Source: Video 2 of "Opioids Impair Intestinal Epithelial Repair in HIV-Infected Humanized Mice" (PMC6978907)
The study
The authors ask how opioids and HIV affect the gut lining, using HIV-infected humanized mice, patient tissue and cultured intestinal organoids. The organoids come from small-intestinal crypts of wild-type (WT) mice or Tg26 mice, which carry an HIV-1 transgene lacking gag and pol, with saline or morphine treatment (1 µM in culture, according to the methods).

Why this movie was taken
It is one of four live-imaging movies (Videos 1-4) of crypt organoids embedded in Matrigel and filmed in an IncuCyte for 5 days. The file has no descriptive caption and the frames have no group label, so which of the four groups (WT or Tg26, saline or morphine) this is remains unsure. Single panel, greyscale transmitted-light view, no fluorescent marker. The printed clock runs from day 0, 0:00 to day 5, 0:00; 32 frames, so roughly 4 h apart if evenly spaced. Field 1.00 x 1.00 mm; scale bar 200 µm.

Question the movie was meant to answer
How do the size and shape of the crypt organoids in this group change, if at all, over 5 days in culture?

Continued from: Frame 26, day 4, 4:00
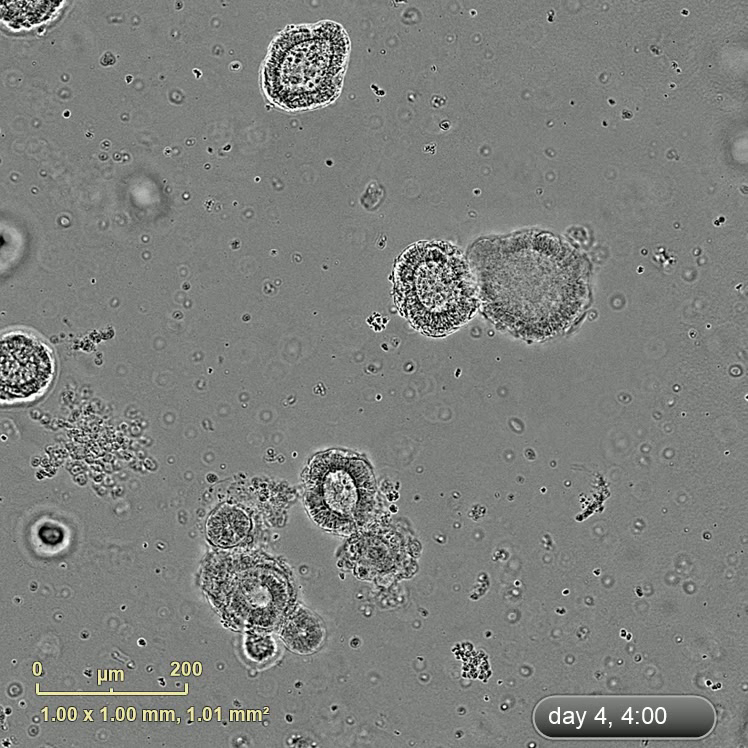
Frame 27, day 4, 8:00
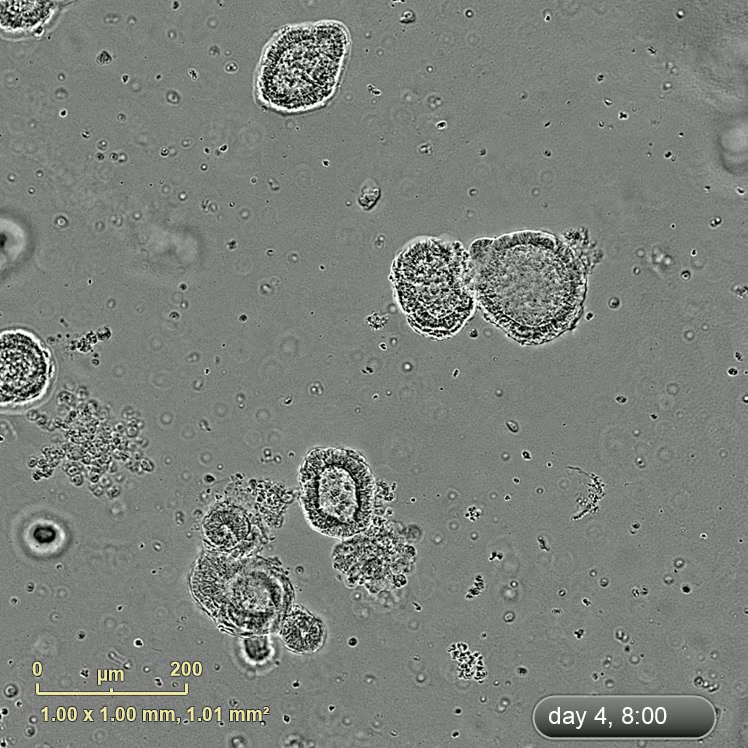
Fluid filling now seems to outpace wall building. The left lobe of the two-lobed body shows this best: its lumen lengthens from about 61 to 75 µm while the body gains only about 9 µm, so its end walls thin slightly, as expected if secretion stretches the epithelium.

The uppermost organoid keeps elongating, from about 140 to 155 µm, with no gain in width. Its notch smooths out, so directional growth or stretching fits better than a local bud.

The large lower-left organoid broadens from about 130 to 140 µm, its pale interior enlarges, and elongated, radially packed cells show in its thick shoulder. That shoulder could become a crypt domain, but may be wall cut obliquely. Each of two small neighbours, above and below, shows radial cells around its own narrow central slit, as either a separate cyst or a crypt bud cut across would.

The right-hand organoid's wall sharpens around a lumen of roughly 105 µm, and its shoulder facing the central organoid now stands out as a small knob, an uncertain bud candidate. The ragged right lobe loses its faint ring again, leaving its organization doubtful.

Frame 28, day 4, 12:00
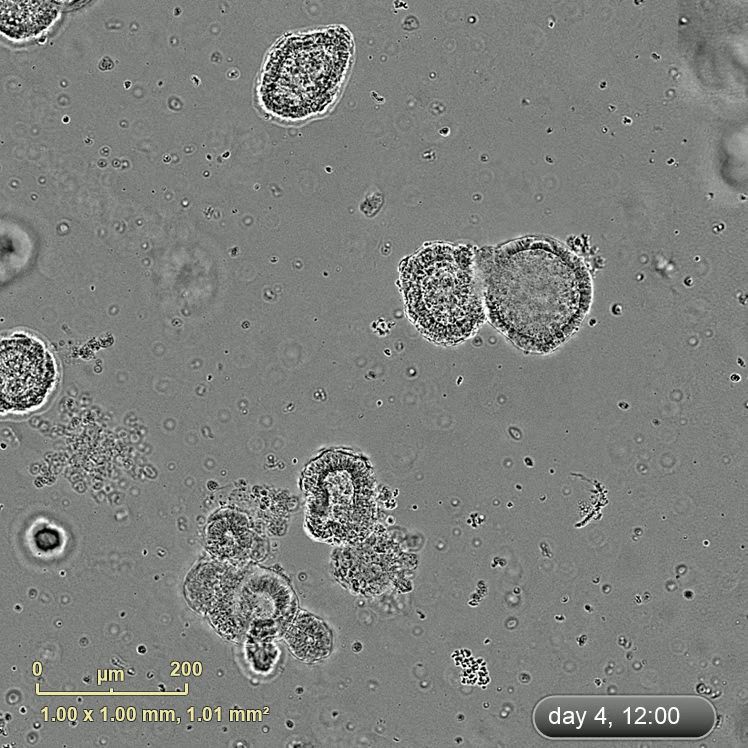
The epithelia now seem to be shifting from simple cysts toward folded, lobed ones, while fluid pressure still stretches the roundest. The large lower-left organoid broadens from about 140 to 150 µm; its thick shoulder becomes a rounded lobe set off by a cleft, beside a dome of tall, radially packed cells around a lumen. That strengthens the crypt-domain reading over an obliquely cut wall, though overlapping cysts remain possible. Its lower protrusion now appears to meet the main wall, so it is again a plausible bud, but no shared lumen is visible.

The left lobe of the two-lobed body lengthens from about 121 to 130 µm as its oval lumen becomes a bent, arch-shaped space, its clear part narrowing from about 52 to 41 µm. The wall has probably folded inward; shed cells filling part of the lumen could look similar. In mouse intestinal organoids, a falling lumen volume helps crypts bud (PMC11999871), but volume is not measured here.

The right-hand organoid's lumen widens to roughly 120 µm inside a thinner wall, as expected if secretion outpaces cell addition, and its knob blends into the contact zone, weakening it as a bud. The uppermost organoid reaches about 160 by 115 µm, an oval without a local bud.

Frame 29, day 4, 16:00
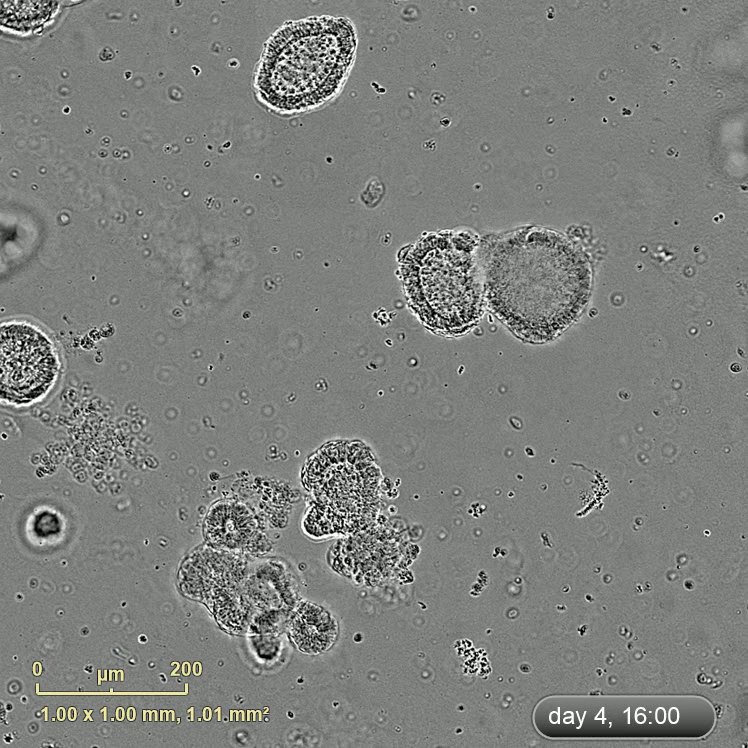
The left lobe of the two-lobed body now gives the movie's best evidence for budding: its epithelium is dividing into domains rather than just expanding. Its length stays near 130 µm, but a notch cuts into its formerly smooth side and sets off a rounded, densely cellular lobe about 50 µm wide, below a dome of radially packed cells around a granule-filled lumen. This supports my earlier infolding reading of the arch-shaped lumen. Apical constriction and local crypt-base cell fates probably drive such folding, as in other intestinal organoids, but no lumen is visible in the new lobe, so it is not a confirmed crypt.

The large lower-left organoid's outer cleft deepens, strengthening its lobed form. Its two small neighbours sharpen into rosettes, each around its own small lumen; separate cysts and crypt buds cut across would both look like this. The central organoid shows small rounded knobs, either buds or extruded cells. The right-hand organoid keeps its size; its fainter wall probably reflects defocus.

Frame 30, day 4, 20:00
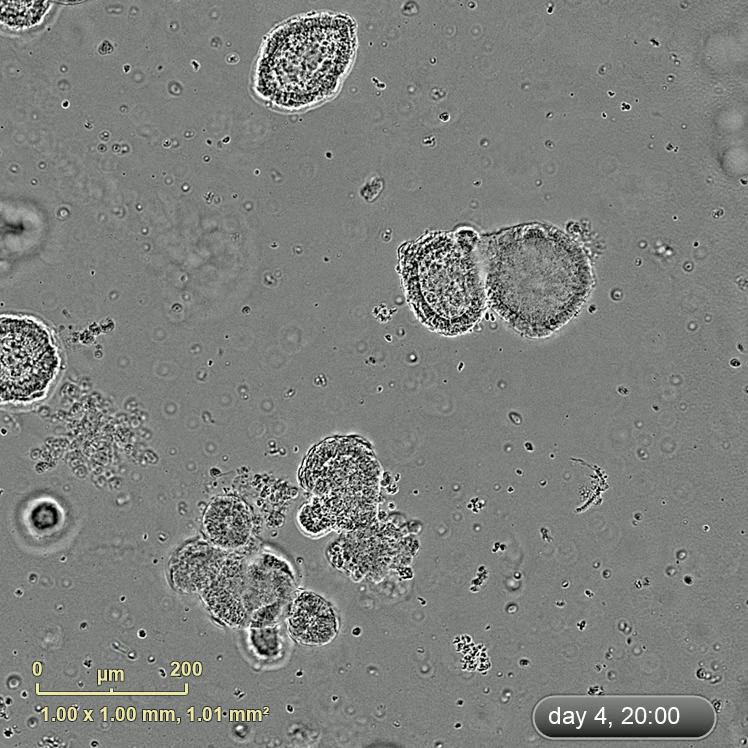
The budding-like lobes are now growing outward faster than the organoids that carry them, as expected if the epithelium adds cells or folds locally instead of inflating evenly. In the large lower-left organoid, the outer lobe extends roughly 10 µm and its cleft deepens on the outer side, while the rest of the body barely enlarges. Local division, apical constriction or both probably drive this; Paneth or stem cells cannot be identified here.

In the two-lobed body's left lobe, the side lobe pushes out about 5 µm and rounds up behind a sharper notch. That persistence supports a bud over a passing fold, but the arched lumen has blurred with focus, so continuity remains unproven.

The central organoid shows a clearer apical border around its lumen, so its columnar wall is intact. Its uppermost knob, about 25-30 µm wide, is now a distinct sphere, which could be a bud, a tiny cyst or an extruded cell group. The right-hand organoid holds its size, so its earlier rapid filling has paused.

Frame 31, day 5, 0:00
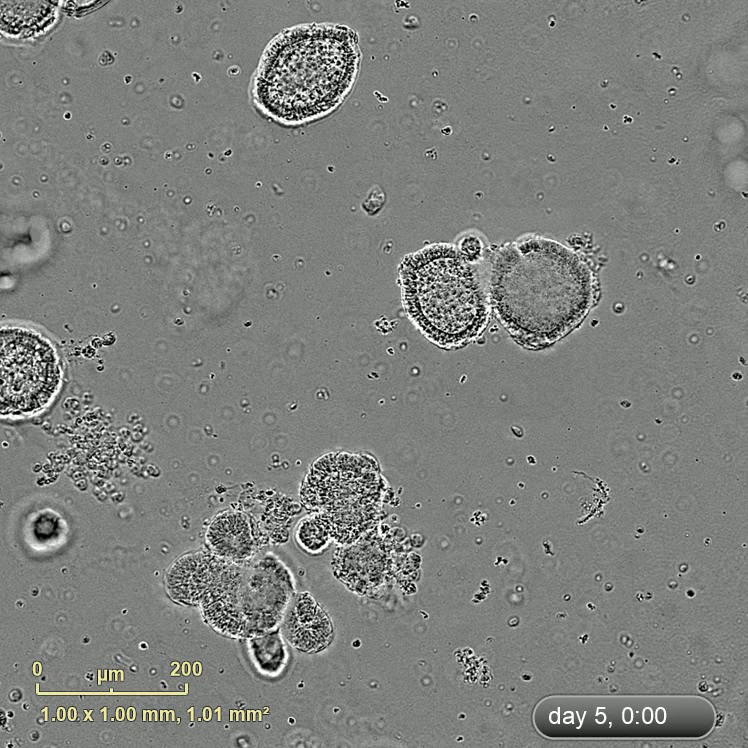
Lobes continue to round up against their parent epithelia, but continuity is still unproven. In the two-lobed body, the left lobe's side bud becomes a nearly complete sphere about 48 µm wide behind a narrow junction. It has taken shape out of a wall that was smooth and bordered empty gel on day 4, 8:00, so neck constriction of a bud is more likely than an abutting cyst. The large lower-left organoid's outer lobe extends several micrometres and shows packed radial cells, consistent with columnar epithelium. Its lower-right neighbour lengthens from about 71 to 83 µm and changes from round to oval.

The ragged right lobe now separates into a compact rounded body beside loose cells, so viable epithelium persists there. The central organoid's upper knob, which rose from a granular corner of its wall, moves outward and sits behind a clear gap; a narrow-necked bud or extruded cells could both look like this.

Over five days, the surviving fragments became large polarized cysts (the central one grew from about 37 to 120-140 µm), and the uppermost became a long oval of about 165 by 130 µm. Few became lobed and none formed a confirmed crypt. Without the group label, this cannot be attributed to morphine or HIV.

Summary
Intestinal epithelium rebuilds itself from crypt fragments by sealing into a polarized cyst, secreting fluid inward and adding cells, normally driven by Lgr5-positive stem cells with Paneth-cell support. Here viable fragments, some hidden in ragged clumps, rounded up and opened probable lumens by day 0, 16:00, while isolated cells and the far-left clump never grew. Through day 1 the cysts enlarged, and two travelled away from their debris. By day 1, 8:00 the central cyst had a thick, radially striated wall, suggesting columnar cells, and granules, probably shed cells, in its lumen; other cysts followed on day 2. Wall growth and fluid filling then alternated: the right-hand organoid's lumen widened from just under 50 µm at day 2, 8:00 to about 120 µm by day 4, 12:00, thinning its wall late. From day 3, 20:00 to day 4, 12:00 the uppermost organoid lengthened without much widening. From day 4, 12:00, two lower organoids became lobed, and one folded out a rounded side bud by 16:00 from a previously smooth wall. Local division, apical constriction or both could drive this. For the lobes and neighbours of the large lower-left organoid, cysts pressing together remain possible. Stem, Paneth and dividing cells were never identified.

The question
The organoids in this well clearly grow: the central one expands from about 37 µm to 120-140 µm, the right-hand one reaches about 135 by 155 µm and the uppermost about 165 by 130 µm. Shape changes less and late. Most remain round or oval cysts; the uppermost goes from nearly round (length/width about 1.1) to an oval (about 1.35), and the large lower-left organoid and the neighbouring two-lobed body become lobed, with one probable bud but no confirmed crypt. Day 0, 0:00, day 2, 8:00 and day 3, 12:00 show the growth; day 4, 4:00 to 12:00 shows the elongation; day 4, 12:00 to day 5, 0:00 shows the lobing. In the paper's three companion movies, equally unlabelled, some organoids already have clear protrusions or buds between day 1 and day 3, so this well stays cystic longer. The movie answers the question partly: size is clear, but budding is limited by focus changes and overlap. Without group labels, the difference cannot be tied to morphine or the HIV transgene, and single fields may differ by chance.

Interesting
1. Some epithelia leave their debris. One lower-left cyst moved about 90 µm in 16 h by day 1, 8:00, while a sphere at upper left moved about 65 µm in another direction and nearby particles held still. Common settling does not explain this; traction on the matrix could. Chicken embryo gut organoids move through Matrigel at 10-20 µm/h (PMC6514079), faster than here. The movement is certain, the cause is not. Volumetric imaging with matrix beads, with and without myosin or integrin inhibition, would test it.

2. Most cysts thrive without budding. In mouse organoids, inflating the lumen early impairs crypt budding, and a fall in lumen volume is needed for it (PMC11999871). Consistently, the widely filled right-hand organoid stays unbudded, whereas the left lobe folds as the clear part of its lumen narrows. They could also be in a spheroid-like regenerative state, lack Paneth cells, or be late. My confidence in any one is low. Lumen volumetry with staining for Lgr5, lysozyme, Sca1 and YAP, plus longer filming, would separate these.

3. Lumens differ within one well: the right-hand one fills widely, whereas the central one stays packed with granules. Shedding and fluid secretion may vary independently between organoids. I am moderately sure of the difference, though focus affects it. Caspase reporters combined with CFTR inhibition or forskolin swelling would test this.

